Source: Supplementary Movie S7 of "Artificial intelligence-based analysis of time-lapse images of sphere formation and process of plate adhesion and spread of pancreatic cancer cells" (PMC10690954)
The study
The authors grow spheres from five epithelial and three mesenchymal human pancreatic ductal adenocarcinoma cell lines, to compare how cell masses, rather than single cells, behave in vitro. Spheres are formed from 3,000 cells per well in round-bottom low-attachment 96-well plates for 7 days, then moved by micropipette to flat-bottom normal 96-well culture plates in growth medium.

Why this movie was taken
It is one of the movies (S5-S8) of formed spheres after transfer to the normal plate. The file has no descriptive caption; from the file order the line is probably one of the mesenchymal ones (PANC-1, KP4 or MIA PaCa-2), but which is unsure. Single panel, greyscale, 4x objective, no fluorescent marker or drug described. The dark round body near the centre at the start is the sphere. One image every 15 min; the printed clock (read as hours:minutes) runs from 0:00 to 60:45. No scale bar in the frames.

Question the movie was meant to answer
What do the sphere and its cells do after transfer to a normal culture plate, and when?

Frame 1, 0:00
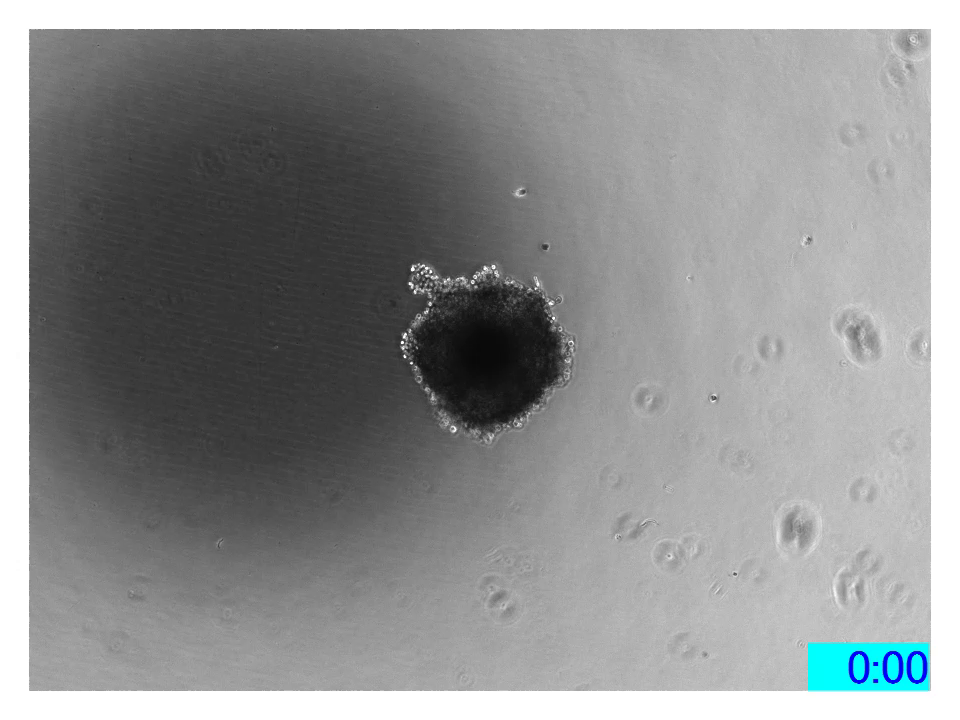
The system is a ball of human pancreatic cancer cells, probably from a mesenchymal line, that aggregated for a week because a low-attachment well gave the cells only each other to hold. In such spheres, cell-cell adhesion and cortical tension generally keep the mass compact, and cells at the rim get more oxygen and nutrients than those in the core. Ordinary culture plastic changes the balance: serum proteins such as fibronectin and vitronectin adsorb to it, integrins can bind them, and actin-driven protrusions can then pull cells outward. The experiment asks whether and when adhesion to the plate overcomes cohesion within the mass, and whether cells leave as a connected sheet or as individuals.

At the start, the sphere is still a compact, unspread aggregate. Its body is too thick to pass much light, so the dark centre cannot by itself be read as necrosis. Round, refractile cells loosely line the edge and form a small grape-like cluster on one side; they may be weakly cohesive, dying or loosened by pipetting, and a still image cannot separate these. No flattened cells or lamellipodia extend onto the surrounding plastic, so the sphere probably rests on the plate without having spread, though early integrin contacts beneath it would be hidden.

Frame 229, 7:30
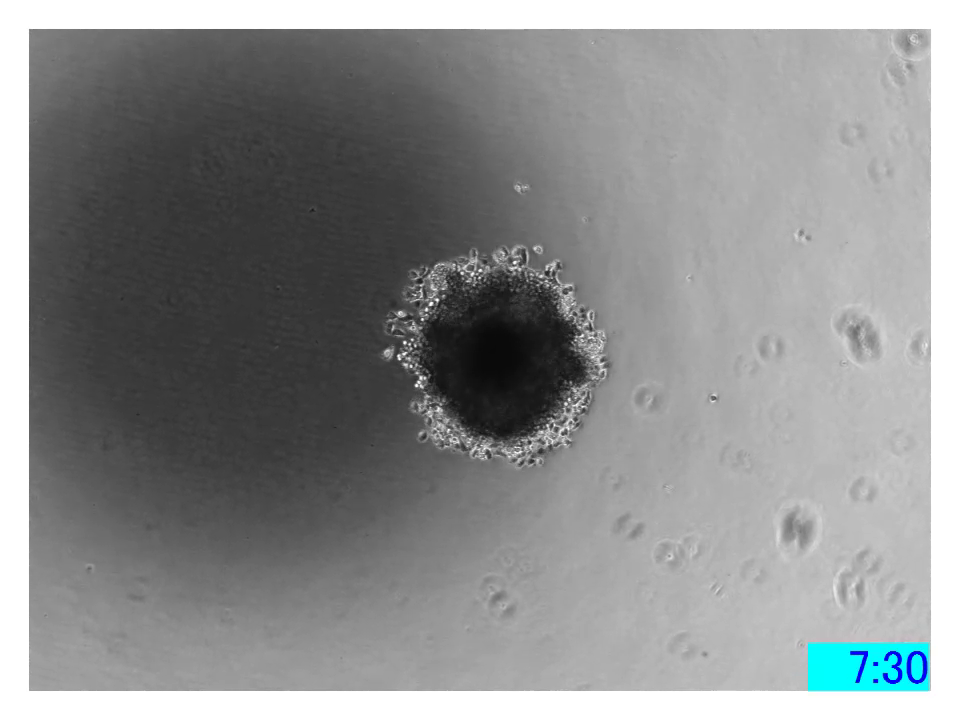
The sphere has started to attach and spread: its rim cells are now gripping the plate and crawling outward, so adhesion to the plastic is beginning to win over cohesion at the base. Before that, the mass was already changing shape. A bud of rounded cells swelled from the flank away from the grape-like cluster within the first hour or two and gained a thick, dark base, while the cluster slowly drew in. The first flattened or detached cells appeared at scattered points of the rim between about 3:00 and 3:45, and from 5:00 to 7:30 they formed a nearly continuous ring a few cells wide. The lag probably reflects integrin engagement and actin reorganisation.

The ring's outer edge is ragged, with separately outlined, sometimes elongated cells and a few just beyond it, so this is a loosely connected crowd rather than a smooth epithelial sheet. It appeared too fast for division to be the main source; cells mostly moved out of the mass, whose dark core remains thick. The cluster merges into the ring, which makes wholesale death of those rounded cells less likely, though some may still be dying.

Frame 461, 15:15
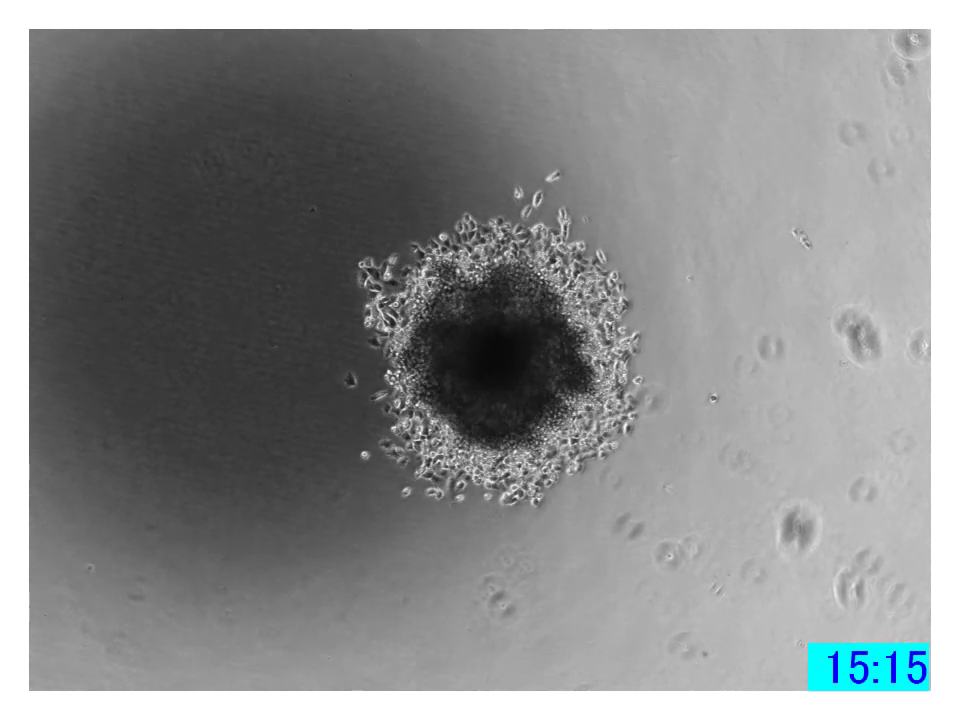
The sphere keeps feeding cells onto the plate, and the front of its outgrowth is loosening, with a few cells and short chains separating from it. The ring has roughly doubled in width, advancing on all sides, and the whole spread area grew by about three quarters in under eight hours, too much for division alone to be likely. The mass widened slightly at its outline while its darkest, deepest zone became smaller, and individual cells now show in its upper part. This fits a mass that is settling lower as it supplies the ring.

Front cells are elongated with gaps between them. At the upper rim, a string of cells stretched out end to end while still tethered, then came free at about 14:30; a round cell lying nearby was there from the start. Weak cell-cell junctions would allow this loosening, as expected of a mesenchymal line. Crowding behind and contact repulsion probably bias movement toward free plastic.

The small isolated body far from the sphere attached and was clearly two cells by about 8:00-9:00. One rounded up at about 13:30 and split, and the other followed by 15:00, leaving a chain of four. These cells can therefore spread and divide without a mass behind them.

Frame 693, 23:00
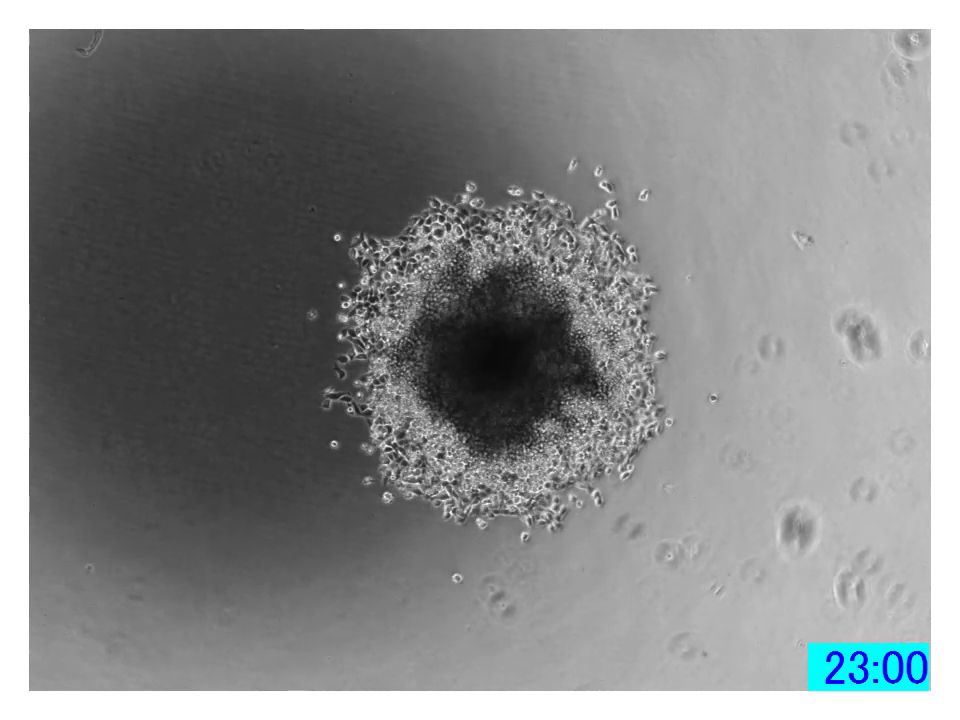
The sphere is still spreading, and its outgrowth has become a broader, fuller carpet rather than dissolving into single cells. Its spread area grew by roughly 40%, against about 75% in the previous interval, and the front also advanced more slowly, by only a few cell lengths on all sides. Gaps behind the front have filled with closely packed cells, so supply from the mass, with some division, is keeping pace with the advance. The mass has thinned further at its upper shoulder, leaving an irregular thick core; cells there may leave unevenly because local cohesion differs.

Most of the cells that had come free at the upper rim were overtaken or rejoined the crowd. The leading one stayed out: it rounded up at about 18:15 and split, and its two daughters had separated by about 21:15. A loose chain then stretched out beside them. Cells beyond the front are thus partly new escapees and partly offspring of earlier ones. Cells in the carpet probably keep weak contacts while crawling.

The distant group stayed at about four cells, barely travelled and drew together from a chain into a compact patch. This fits crowding as a source of outward bias, though one group proves little. Other round, bright rim cells could be mitotic, loosely attached or dying.

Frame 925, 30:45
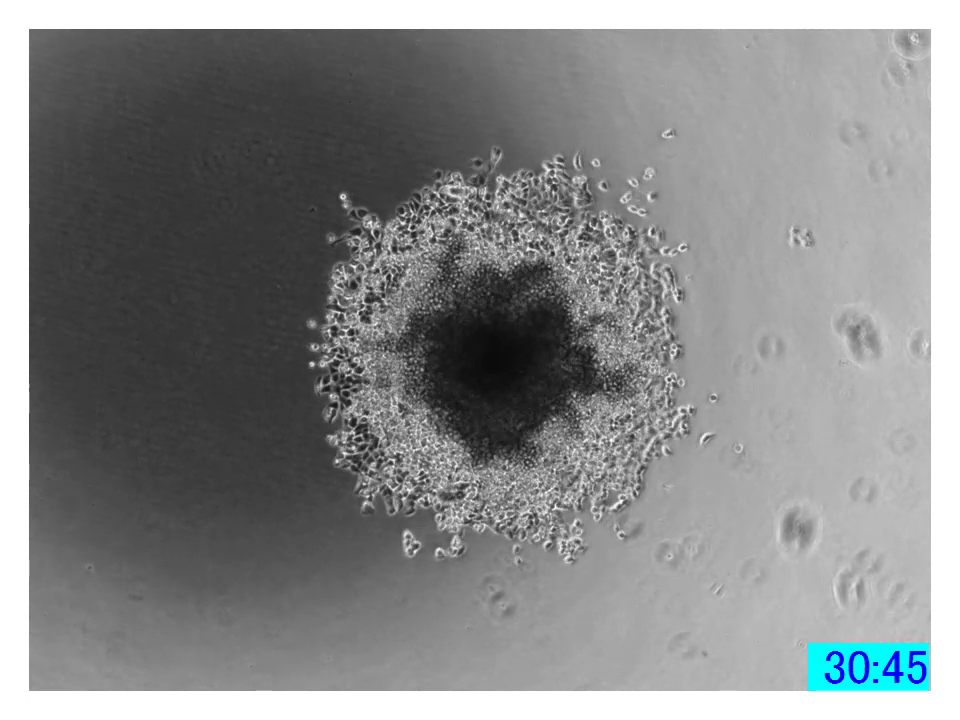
The sphere keeps spreading as a loosely cohesive carpet, fed by a mass that is being drawn apart unevenly. Spread area rose by roughly 30%, but the front moved outward about as far as in the previous interval. The smaller percentage therefore mainly reflects a larger starting area, with no clear loss of motility.

The inner carpet is now broad and tightly packed, while rim cells are larger-looking, separately outlined and often elongated. The thick core has not shrunk in outline but has become lobed, with an arm extending on the flank where a bud formed in the first hours; probably strands of still-adherent cells are pulled outward by crawling neighbours while the centre stays cohesive. With the core this persistent, division probably adds to the supply.

Spindle-shaped cells have moved farther beyond the upper rim and a couple lie off the lower flank, so single-cell escape continues as a minority behaviour. The distant group has grown from about four cells to a tight cluster of perhaps five or six. Rounded, refractile cells appeared in it at about 29:00, so a further round of division is likely, although daughters cannot be followed one by one.

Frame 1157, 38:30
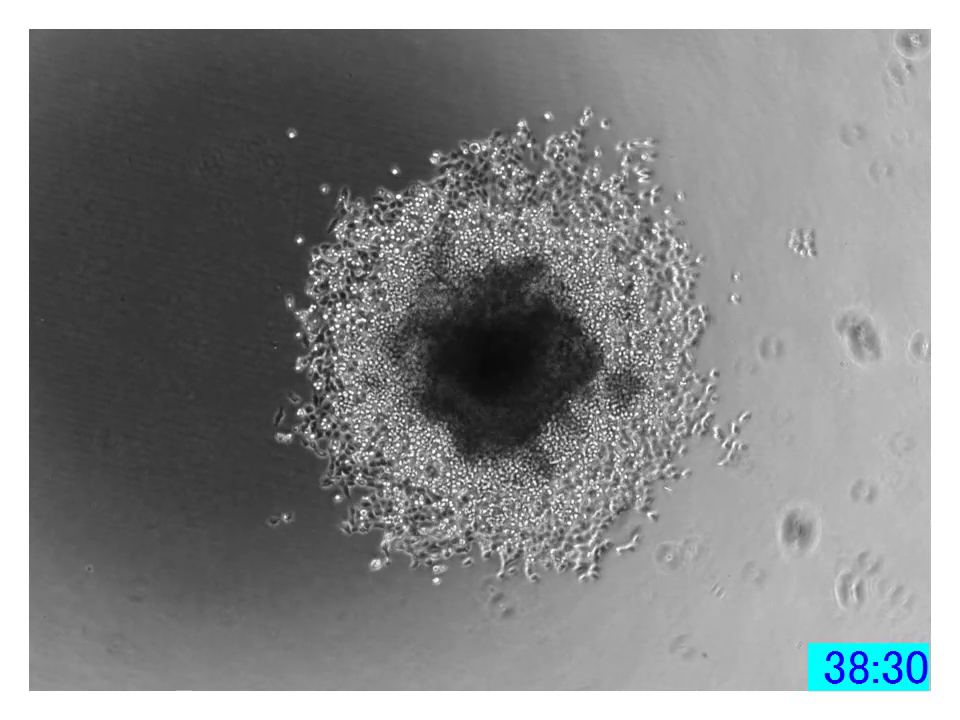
The sphere keeps spreading at much the same pace, and one strand of its thick mass has come apart: the arm on its flank thinned at the base and, by about 34:30, left a small multicellular clump surrounded by carpet. Crawling neighbours probably stretched the bridge until it failed or flattened, while contacts within the clump held. The main core has not been eroded: its outline is as wide as before, and the flank left behind by the arm has filled in, so it is still a reserve of cells.

The spread area grew by about a quarter to a third. The front overtook most of the spindle cells beyond the upper rim, while a short, loose chain now projects from the lower flank. Escape therefore remains a minority behaviour and is often temporary. The distant group has reached about seven or eight cells without joining the carpet, which fits continued division.

The carpet's beaded, bright look comes and goes between time points, so it reflects focus rather than mass rounding or death. The few isolated round cells off the upper rim may be loosely attached or drifting.

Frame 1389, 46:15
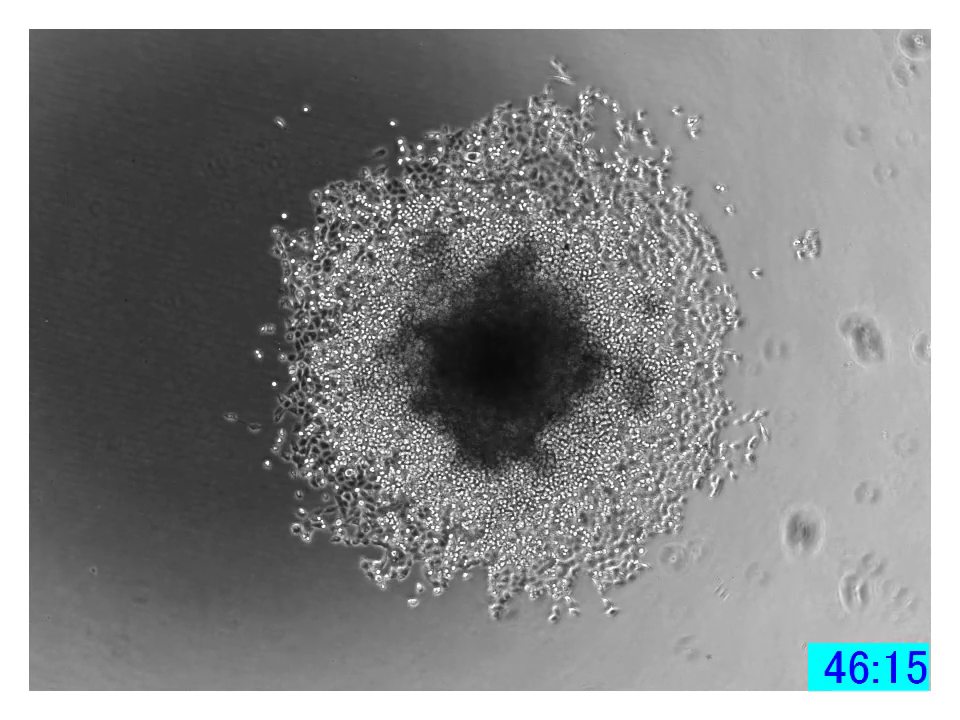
The sphere is still spreading at much the same pace, and its thick mass is being drawn into a star shape as crowded cells are pulled or crawl into the carpet. Spread area grew by about a quarter, with the front advancing a few cell lengths on all sides. The core's points have sharpened while its centre stays thick and its outline is no smaller. A faint strand on its upper shoulder has become a separate thicker patch, so fragmentation is now recurring. The earlier clump has drifted outward and become paler and more drawn out, probably because its cells are flattening into the carpet or being carried with it.

Division probably helps keep the carpet packed despite its growing area, though separate mitoses cannot be counted in it. The upper rim advanced as loose strings of cells that crossed earlier gaps but left a new open bay between them, while short chains project from the lower rim and a few spindle cells lie ahead of the upper one, consistent with weak, changeable contacts. The distant group remains small and separate, but the front is now approaching it.

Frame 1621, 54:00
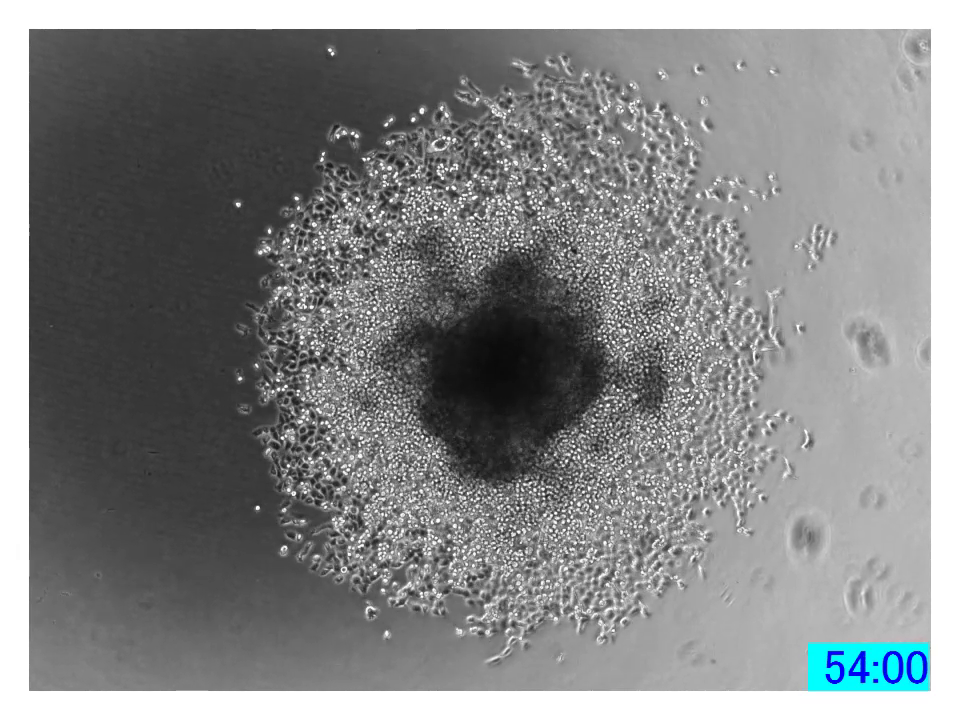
The sphere is still feeding its spreading carpet, and its thick core is being remodelled without shrinking. From about 50:00 the lower outline of the main body became smoother, while the upper lobe narrowed and developed a paler neck and one flank kept only a thin arm. Cohesion and contractility may be smoothing the body as its points drain into the carpet. Its covered area did not fall, however, so there is no sign that the core as a whole is pulling in.

On the other flank, the separated clump has become darker and more compact, and from about 48:00-50:00 a thin bridge of thicker material again links it to the core. Flattening into the carpet therefore does not explain its behaviour here. Its cells are probably still cohering or being squeezed by crowded neighbours, and the bridge may be cells regathering or piling up between the two.

Spread area grew by roughly a fifth, again only a few cell lengths on most sides. Loose chains and single cells still precede the front. The distant group has loosened into a more elongated cluster and remains just outside the carpet.

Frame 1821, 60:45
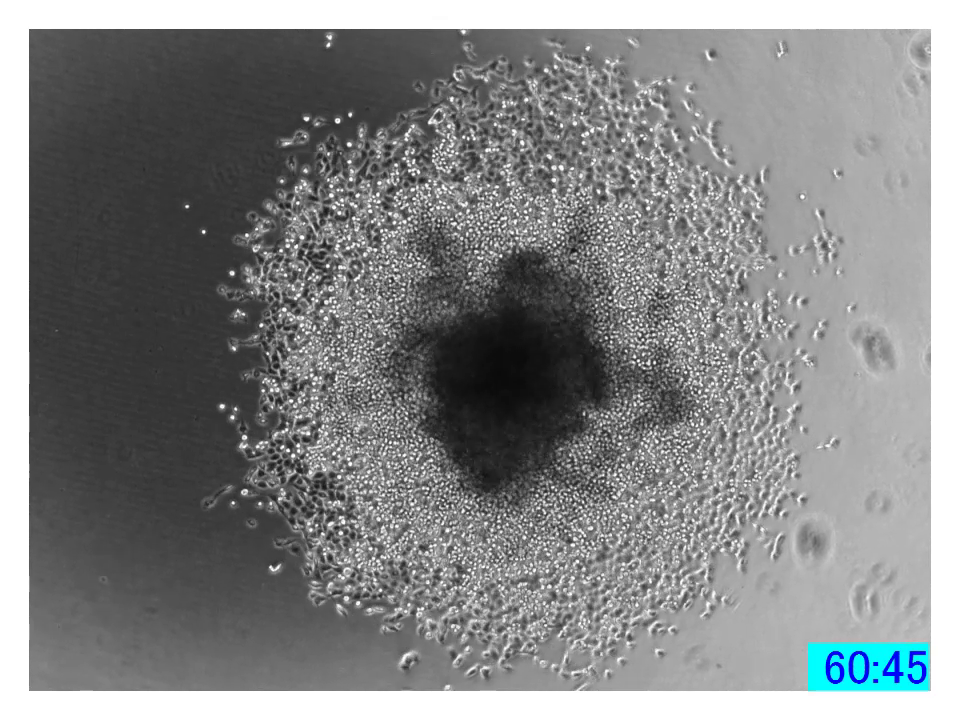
The sphere is still exporting cells after 60 hours, but it has not dissolved: a thick, cohesive core persists inside a carpet that grew by at least another 17%, with its upper front now reaching the edge of the field. The front again gained only a few cell lengths, at an undiminished pace, with crowded cells behind it and elongated cells, short chains and singles ahead, so collective spreading with weak contacts still dominates over lasting escape.

The smoother outline seen at 54:00 did not last: the core's lower end has tapered, its upper lobe has become a distinct knob, and faint strands reach into the carpet. Crawling neighbours and internal cohesion probably keep reshaping it without either winning. The flank clump has become paler and more spread out again while its thin bridge to the core persists, so its compaction was also temporary. Core depth is hidden, so cell loss and death inside cannot be judged.

The distant group has drawn out long processes toward and away from the carpet and is separated from the front by only a narrow gap holding loose cells; it has not clearly merged.

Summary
The sphere is a cohesive tumour-cell mass that becomes a reservoir for outward migration once its cells can grip plastic. For about 2.5 hours it stayed unspread, apart from a bud swelling on one flank. It released scattered rim cells between about 3:00 and 3:45 and formed a nearly continuous ring between 5:00 and 7:30. Integrin-based adhesion and actin-driven crawling probably overcame cohesion at the base, although neither was imaged.

The ring had become a wide, loose outgrowth by 15:15 and a packed carpet by 30:45. By 60:45 the carpet and core covered roughly eleven times the sphere's starting area. Migration from the mass explains the early spread. Division also contributed: isolated cells rounded up and split at about 13:30-15:00 and 18:15-21:15, though divisions in the carpet cannot be counted. Elongated cells and short chains led the front, but many escapees were overtaken, so spreading was mainly collective with weak contacts.

The core's flank arm, where the early bud had formed, broke away as a clump by about 34:30 and was bridged to the core again from about 48:00-50:00. The core was repeatedly reshaped but never eroded in outline. It stayed thick to the end, probably because internal cohesion resisted the pull of crawling neighbours.

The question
The movie clearly answers what this sphere does overall. It attaches, releases visible rim cells by 3:45, and spreads through 60:45 without dissolving. The frames at 0:00 and 7:30 bracket the onset; 15:15, 30:45, 46:15 and 60:45 show continued outgrowth around a persistent core.

It answers what individual cells do only partly. Separate spindle cells and chains show weak cohesion, and a few isolated cells can be seen dividing, but crowded cells cannot be tracked, and death cannot be identified. Attachment beneath the sphere could precede the visible onset. The companion films give context: over the same period one sphere stays round and unspread (S5), one flattens into a coherent sheet (S6), and one sheds scattered cells around a large dark mass (S8). This sphere lies between the last two. In other work, mesenchymal lines including PANC-1, KP4 and MIA PaCa-2 form grape-like spheres of loosely attached cells (PMC7990961), which fits the early rim. With one sphere per film and no line named in the files, the movie cannot establish that this behaviour is mesenchymal.

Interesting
First, the outgrowth's radius increased by similar amounts between 15:15, 30:45, 46:15 and 60:45, after a faster advance from 7:30 to 15:15. Front-cell crawling, rather than cell supply, may limit the later spreading. The pattern is fairly clear; the cause is uncertain. Blocking division (mitomycin C) or Rac-driven protrusion, while tracking nuclei, would separate them.

Second, the thick core covers a larger area at 60:45 than the dark body did at the start, perhaps one and a half times as much, despite exporting a large carpet. Its darkest zone shrank between 7:30 and 38:30, so it probably flattened, while division may have replaced cells; in mesenchymal spheres proliferating cells are spread throughout (PMC7990961). I am confident of the persistence, less so of the exact size, because illumination changed during the film. Confocal or light-sheet volumes with EdU and a death marker would test the cause.

Third, a distant pair of cells founded a small group: four cells by 15:15 and about seven or eight by 38:30. It stayed together beside free plastic until at least 46:15, then loosened as the carpet approached. Low crowding may give little push to disperse. The early divisions are clear; confidence in the cause is low with one group. Sparse labelled cells, plated at different distances from spheres, could separate crowding from soluble signals.

